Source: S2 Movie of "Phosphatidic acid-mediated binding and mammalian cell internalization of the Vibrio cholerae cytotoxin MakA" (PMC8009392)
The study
The authors apply MakA, a cytotoxin secreted by the cholera bacterium, to cultured mammalian cells and examine how it interacts with the cells and their organelles.

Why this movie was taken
It is part of the work on intracellular organelles. Living human colon CaCO2 cells express GFP-Lamp1 (green, lysosomal marker). Left panel: vehicle (20 mM Tris). Right panel: 250 nM MakA labelled with Alexa568 (red). Nuclei are stained with Hoechst 33342 (blue). Confocal imaging began 24 h after treatment; the printed clocks run from 0 to about 10 min 14 s. Playback is 4 frames per second. Scale bars 10 µm. White and purple arrowheads in the right panel were added by the authors; the movie caption does not explain them.

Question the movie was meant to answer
How are Lamp1-labelled structures distributed, and how do they look and behave over time, in cells with and without MakA, and where is MakA relative to them?

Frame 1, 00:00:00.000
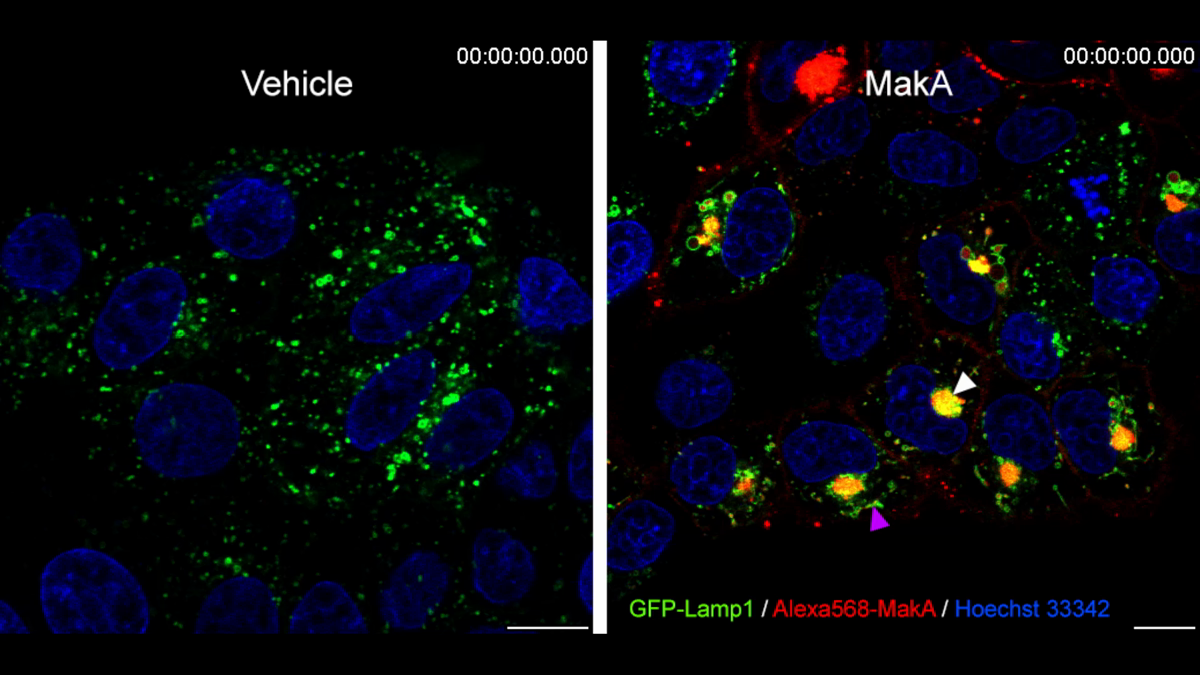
Lysosomes and late endosomes carry Lamp1 in their limiting membrane, so GFP-Lamp1 outlines these acidic, degradative compartments in the CaCO2 cells. In healthy cells generally, they travel both ways along microtubules, fuse with endosomes and digest what the cell takes up. Surface-bound MakA could enter by this route, and the movie asks what has become of the compartment after 24 h, so the onset has already passed.

In vehicle cells the lysosomes are dispersed as many separate puncta and small hollow rings, mostly under 1 µm across, the rings being Lamp1 membrane around an unlabelled lumen, with looser groups beside some nuclei.

In many MakA-treated cells, the toxin has gathered into one compact juxtanuclear mass overlapping Lamp1 (white arrowhead), in places lying against an indented nucleus. Enlarged Lamp1 rings, up to about 3 µm across, and elongated, tubule-like profiles (purple arrowhead) surround these masses. In several cells the large rings already contain MakA across their interior, so toxin is inside swollen endolysosomes from the start. The mass itself is probably toxin packed with endolysosomal membrane, since other work describes MakA-containing endolysosomal membrane aggregates (PMC10262753), though overlap alone cannot show that. Fainter MakA along some cell borders suggests that toxin remains at the plasma membrane.

The response is uneven: several cells lack a mass, including one with condensed mitotic chromosomes and scattered lysosomes. One large MakA mass shows little Lamp1, perhaps because that cell expresses little reporter.

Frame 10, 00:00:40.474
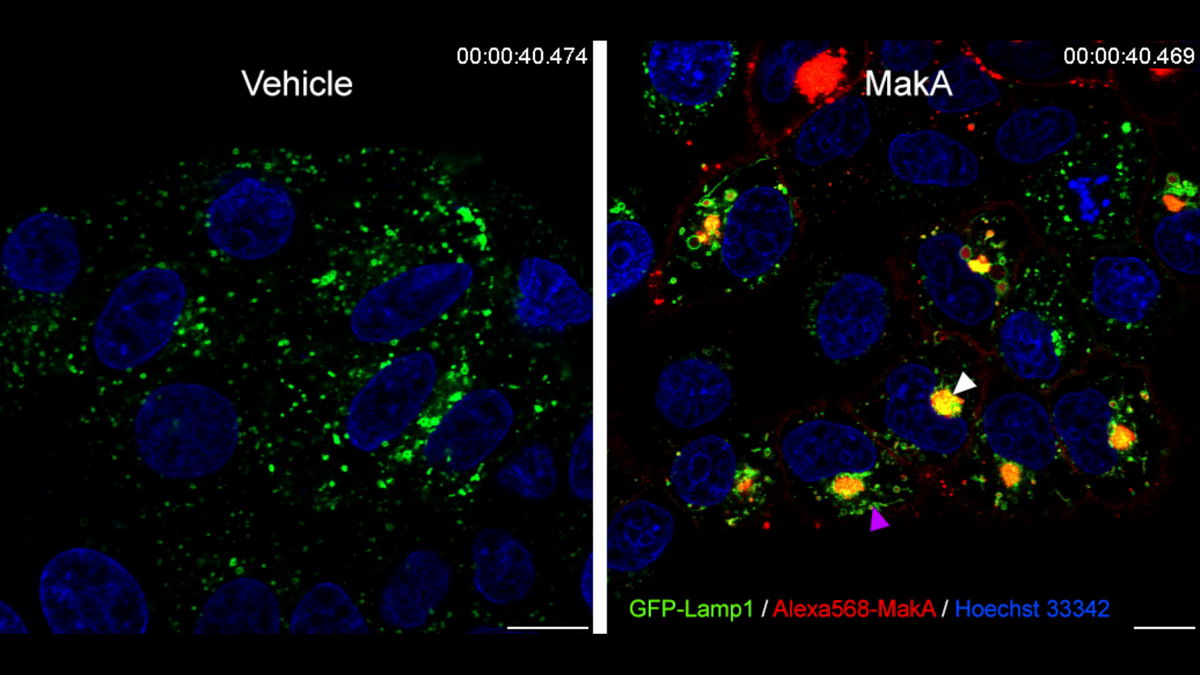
Lysosomes in the vehicle cells remain highly mobile: many puncta have changed position between the 20-second samples, while the looser groups beside the nuclei persist as their members rearrange. This fits motor-driven runs along microtubules mixed with pauses and local jostling, although movement through the thin optical section also makes puncta appear and vanish, and the sampling is too sparse to follow most of them individually.

In MakA-treated cells, the toxin-rich masses hold their place and shape against the nuclei, while the Lamp1 membranes around them keep rearranging. In one cell near the upper edge of the group, a thin Lamp1 tubule, only a short segment at the start, lengthens from about 8 to 13 µm between 0:20 and 0:40 and curves away from the cluster above the nucleus. An advance of roughly 0.3 µm per second fits motors drawing out membrane, though part of the tubule may have come into the section. It carries no distinct MakA signal, whereas large Lamp1 rings beside the masses still enclose toxin. Transport and remodelling therefore continue around a stable core.

The mitotic cell keeps its chromosomes condensed and its lysosomes scattered.

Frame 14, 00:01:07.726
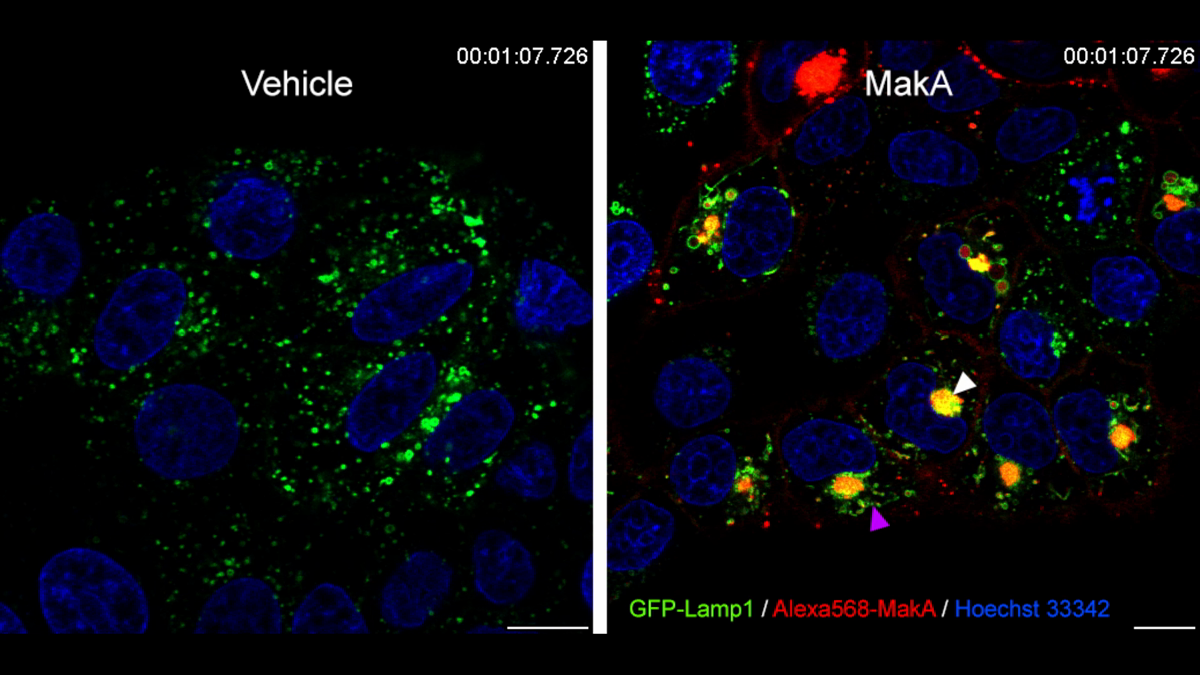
Lysosomes in the vehicle cells keep exchanging positions, and even their clusters turn out to be loose associations. The chain of Lamp1 organelles beyond one tip of the elongated nucleus has opened into separate clumps, while the group between the two neighbouring nuclei persists with its rings and puncta rearranged. Motor transport and transient tethering probably account for this. With 27 seconds between samples, and organelles able to leave the optical section, I cannot tell separation from fission.

In the MakA-treated cells, the toxin-rich masses remain fixed beside their nuclei, with no clear growth or dispersal. The larger Lamp1 rings next to one mass also stay nearly in place and still enclose MakA signal, so the toxin is held in lasting enlarged compartments. Their size or crowding probably restrains them. The finer surrounding profiles vary more, but the edge cell's long tubule is still extended above the nucleus, joined to its cluster by a branched base, and in the far-side cell a new short tubule ending in a small ring reaches out from the mass. Some tubules are therefore sustained rather than fleeting. The mitotic cell has not visibly progressed.

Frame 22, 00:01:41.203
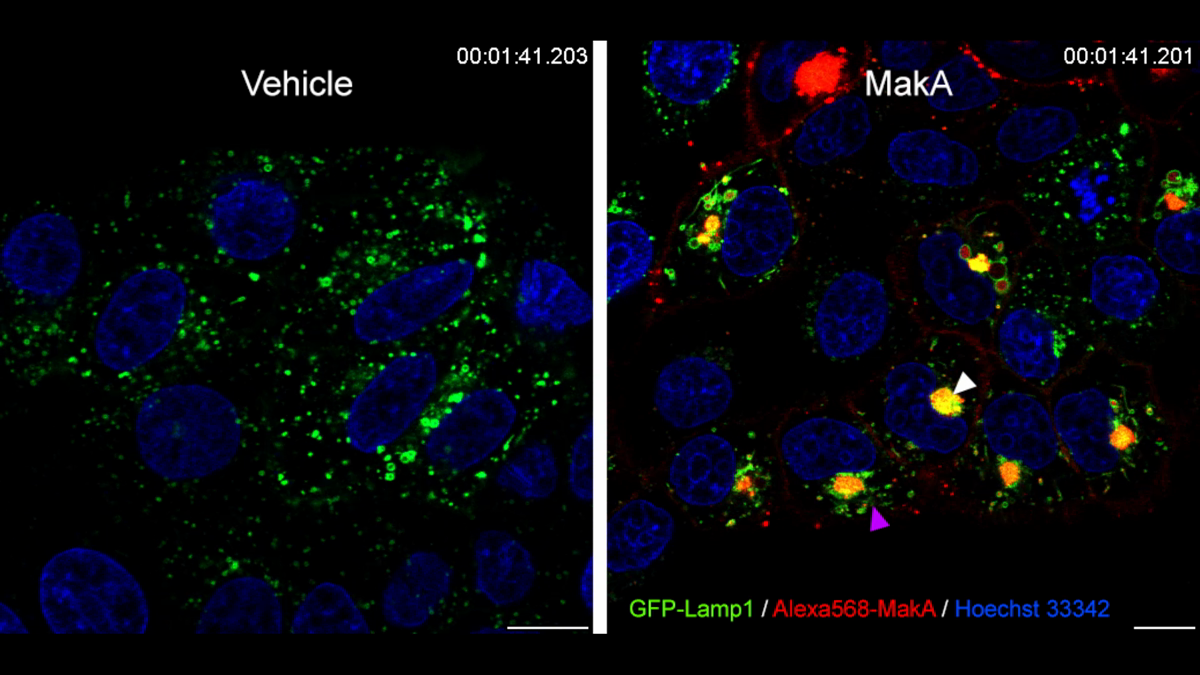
Vehicle lysosomes continue to disperse and regroup, mostly in the last 20 seconds. The clumps beyond the elongated nucleus's tip break into smaller puncta, while the crowd between the two neighbouring nuclei loosens and several distinct rings lie just below it. Lysosomes have probably slipped their transient contacts and moved along microtubules. A slight focal shift could also resolve rings that looked solid before, so I would not infer swelling.

In MakA-treated cells, remodelling is clearest in the edge cell: its long tubule still reaches over the nucleus, a Lamp1 body holding MakA appears along it by 1:20, and by 1:41 a second tubule runs out from the same rings in the opposite direction. Lysosomal kinesins can pull such tubules (PMC10203878), and MakA can itself build membrane tubes at lysosomal pH (PMC8824476). The long one shows no distinct MakA along its thin parts, which leans toward motors here, but I cannot tell whether the new one grew or entered the section. The toxin cores stay put, and rings in the central cell still hold MakA, which supports long-lived retention alongside active membrane traffic. The mitotic chromosomes remain condensed.

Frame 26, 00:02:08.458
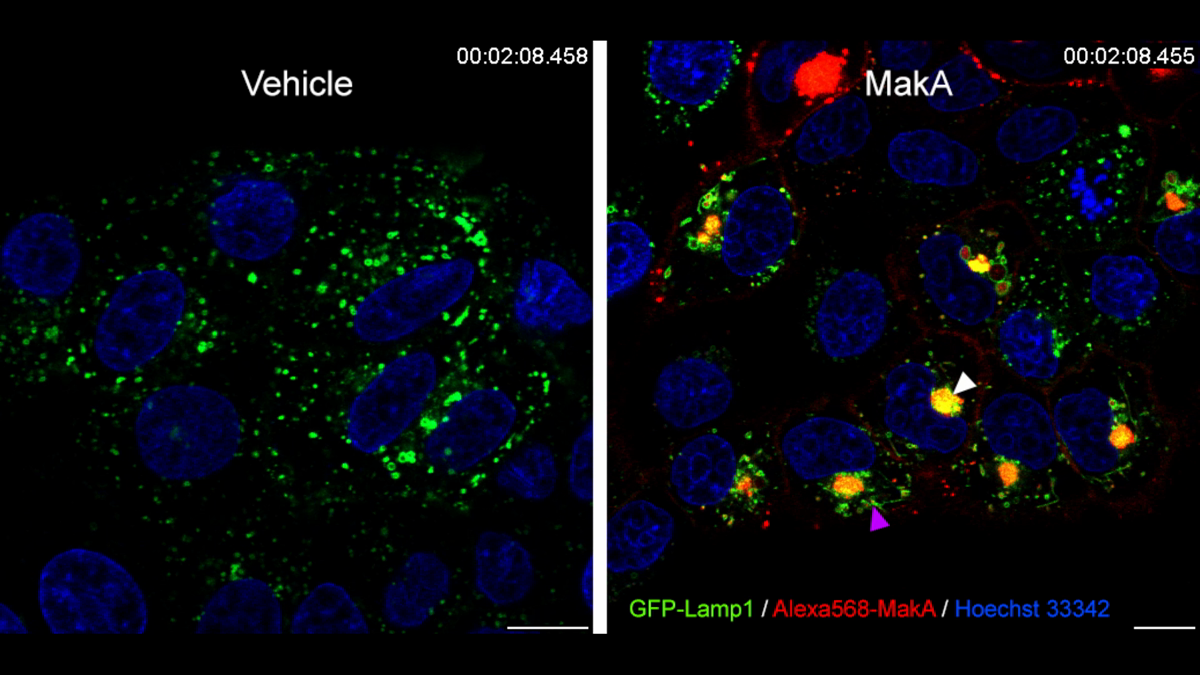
Vehicle lysosomes keep reshuffling, but regrouping now accompanies dispersal. Those beyond the elongated nucleus's tip have gathered into a streak and a compact knot, and a new elongated Lamp1 profile lies along the nucleus's lower flank. It could be a tubule or several lysosomes lined up on a microtubule. The group between the two neighbouring nuclei persists, including a closely apposed pair of organelles, so some contacts outlast 27 seconds while nearby puncta are replaced. Elongated Lamp1 profiles are therefore not exclusive to toxin-treated cells; MakA's clearer distinction is the dense toxin mass with rings and tubules crowded around it.

In the MakA-treated cells, the cores remain anchored and the central cell's rings still hold toxin. The edge cell's second tubule has shrunk to a hook beside the rings, while its long tubule still ends far above the nucleus. In the far-side cell a long, thin Lamp1 tubule now skims the nucleus, and fine tubules stand out beside the purple-arrowhead mass. Some of these membranes probably extend or retract within tens of seconds and others last a minute or more, while the toxin store barely changes. The mitotic cell has not visibly progressed.

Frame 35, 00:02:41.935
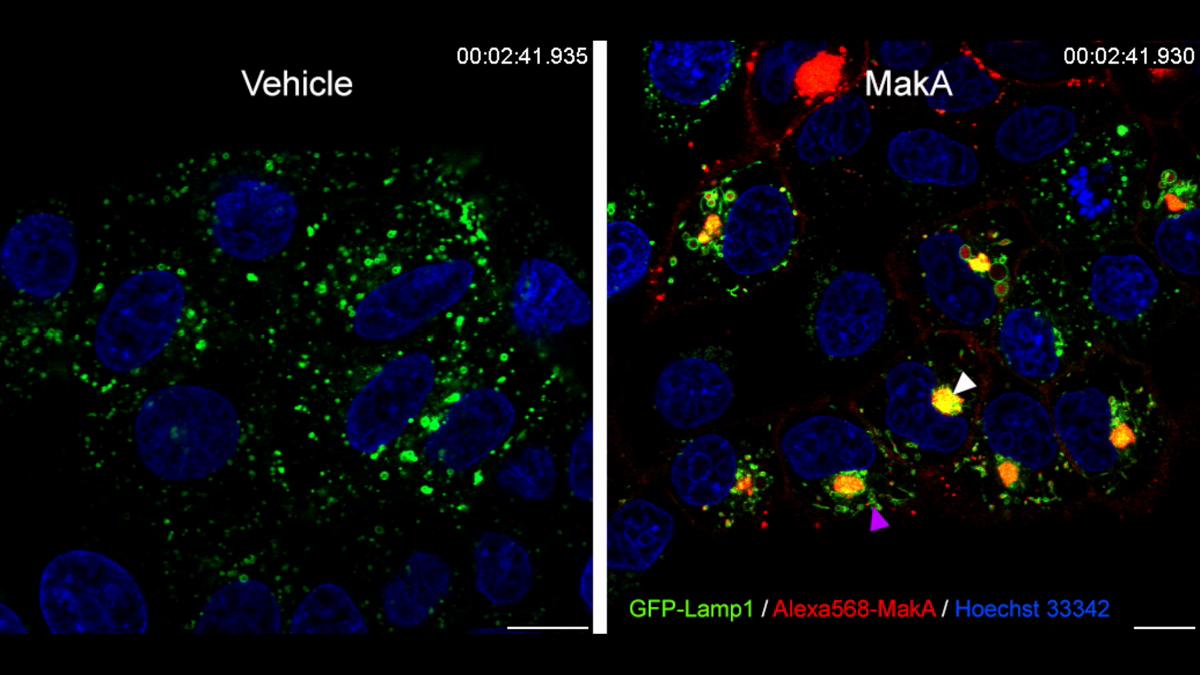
Vehicle lysosomes keep trading contacts. The streak and knot beyond the elongated nucleus's tip first merge into one longer file, then loosen into a cloud of small puncta and rings by 2:41. The elongated Lamp1 profile on that nucleus's flank lasts through 2:21 and then gives way to separate puncta. This favours lysosomes lined up on a shared track, though a tubule that broke up or left the section would look similar. The closely apposed pair below the two neighbouring nuclei also disperses, while clumps directly between those nuclei persist, so tethering there is probably longer-lived.

In MakA-treated cells, the toxin cores stay put and the central cell's rings still hold MakA. A cell beside the purple-arrowhead cell now shows a large rounded compartment of about 2.5 µm against its mass, partly outlined by Lamp1 with faint MakA inside, which was not visible there at the start. It may have swelled or drifted into the section. In the far-side cell the MakA-filled ring is now crossed by an inner Lamp1 band, from infolding or an overlapping organelle. The edge cell's long tubule survives, carrying beads, while shorter profiles replace the fine tubules near the purple arrowhead. The mitotic chromosomes look slightly more compact, too little to call progression.

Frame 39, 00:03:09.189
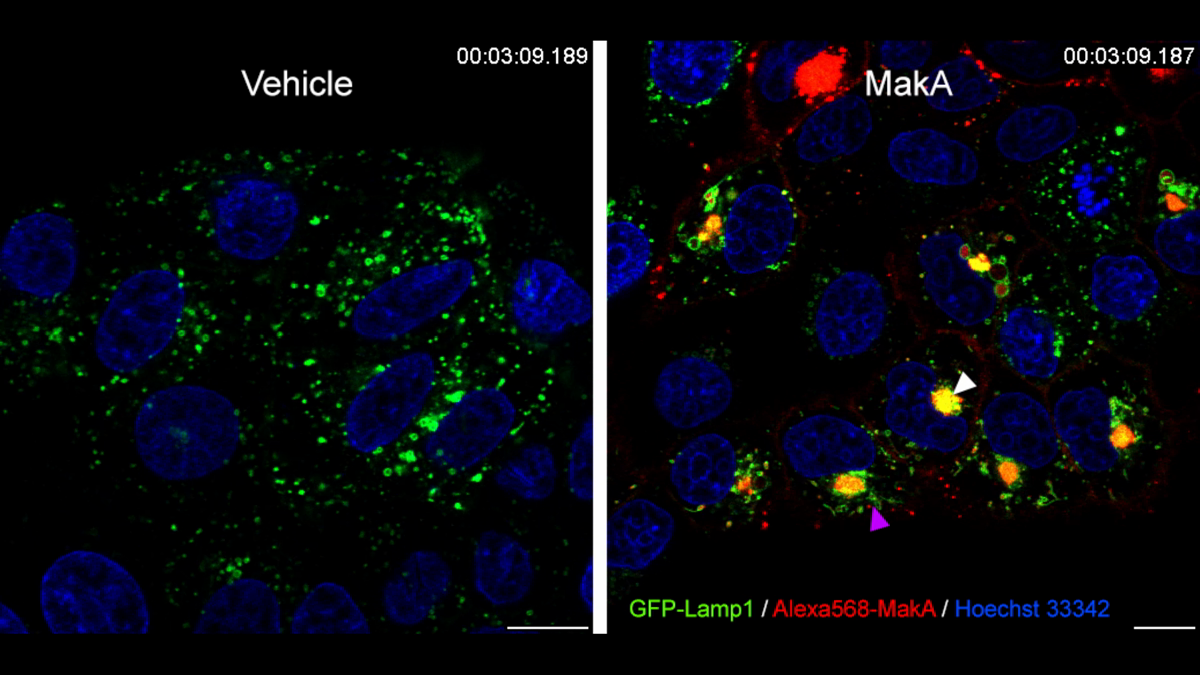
Vehicle lysosomes keep making and breaking short-lived contacts. In the single 27-second gap to this time point, the bright knot beyond the elongated nucleus's tip has spread into a looser arc of small puncta, and many scattered puncta and rings have been replaced. Meanwhile the two clumps between the neighbouring nuclei stay put, with finer Lamp1 material now filling the space between them. That persistence supports longer-lived tethering or crowding there, perhaps near a microtubule-organising centre, which is unlabelled.

In MakA-treated cells, the toxin cores again hold position and the central cell's rings still enclose MakA. In the edge cell, however, the separate Lamp1 rings beside the mass have given way to elongated, loop-like profiles. The rings may have been stretched or have fused, but rotation through the section would look similar. Membrane around the toxin store therefore remains pliable. The mitotic chromosomes again appear as looser clumps, so their earlier slight compaction was probably a change in orientation or focus.

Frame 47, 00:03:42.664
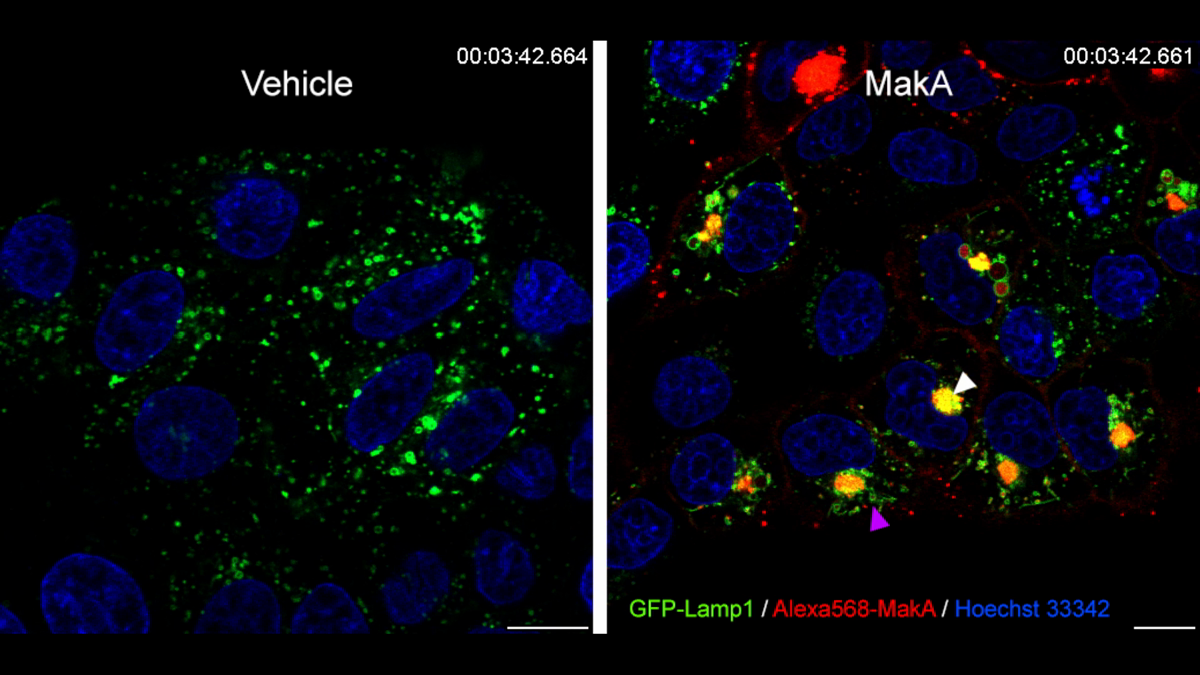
Vehicle lysosomes regroup beyond the elongated nucleus's tip: the loose arc gathers into brighter clumps by 3:22, and much of this knot is still there at 3:42. Between the two neighbouring nuclei, the lower clump stays compact, but in the last 20 seconds the upper one loosens into finer, streaked Lamp1 profiles and the rings below the nuclei largely scatter. My earlier suggestion of longer-lived tethering there now holds only for the lower clump. Lysosomes probably shift between tethered and motor-driven states, although some may simply have left the section.

In the MakA-treated cells, the toxin cores stay put while the Lamp1 profiles around them change shape. In the central cell, the smaller of the two far-side rings, blurred at first, now shows a complete Lamp1 outline about 2.4 µm across, against 1.5 µm of visible outline at the start. It has either swelled or moved squarely into the section. It holds roughly four times as much MakA signal as the 3.2 µm ring touching it, and in both the signal spreads across the interior, as it has throughout. Toxin therefore lies in the lumen, and the two neighbours have not mixed their contents. The mitotic chromosomes remain condensed.

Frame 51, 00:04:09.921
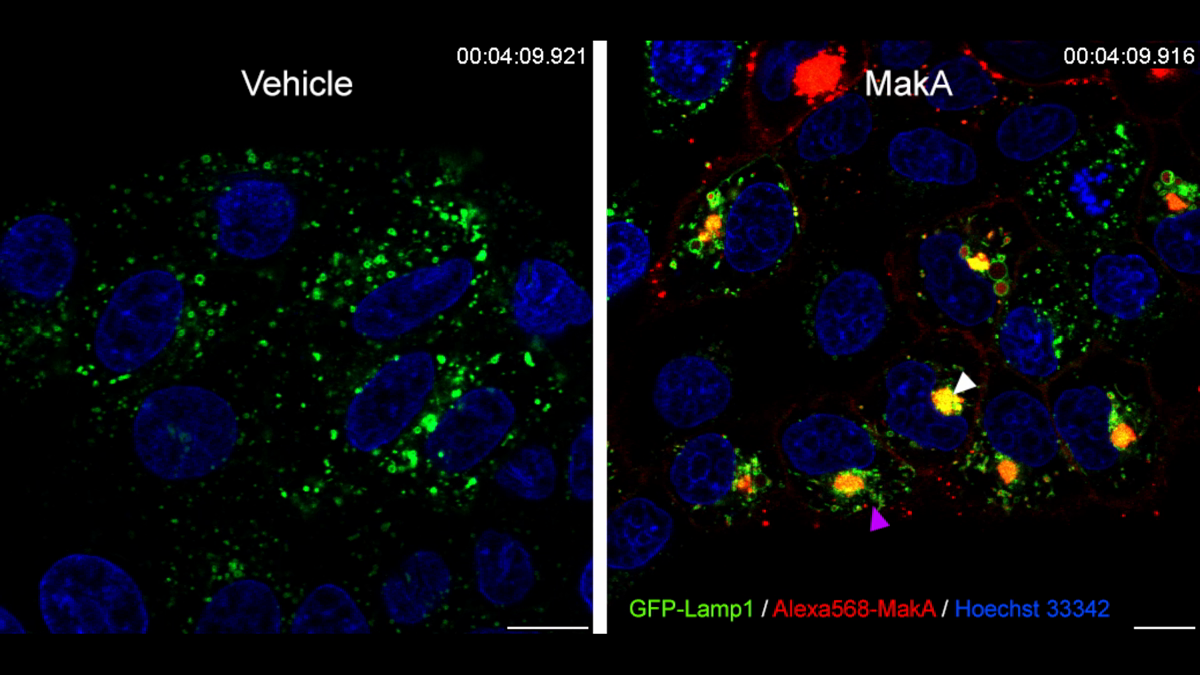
Vehicle lysosomes swap neighbours again in this single 27-second step. The knot beyond the elongated nucleus's tip frays at its edges, and a bright Lamp1 body now sits close to that tip. The streaked profiles between the two neighbouring nuclei give way to separate puncta, which fits a file of lysosomes dispersing, though tubules breaking up would look similar. The lower clump there stays, again the longest-lived contact in these cells, while a new cluster of rings and puncta has gathered just below the nuclei, where lysosomes had scattered earlier.

In MakA-treated cells, the toxin cores hold position. The central cell's two far-side rings still contain MakA at unequal levels, supporting lasting retention in separate compartments, while the ring on the opposite side looks narrower. Small MakA-bearing Lamp1 bodies, one with a tail, are back in view above the mass. Similar tailed bodies lay there at the start, so toxin also occupies smaller carriers that shift position and shape and pass in and out of the section. The mitotic chromosomes remain condensed, without visible progression.

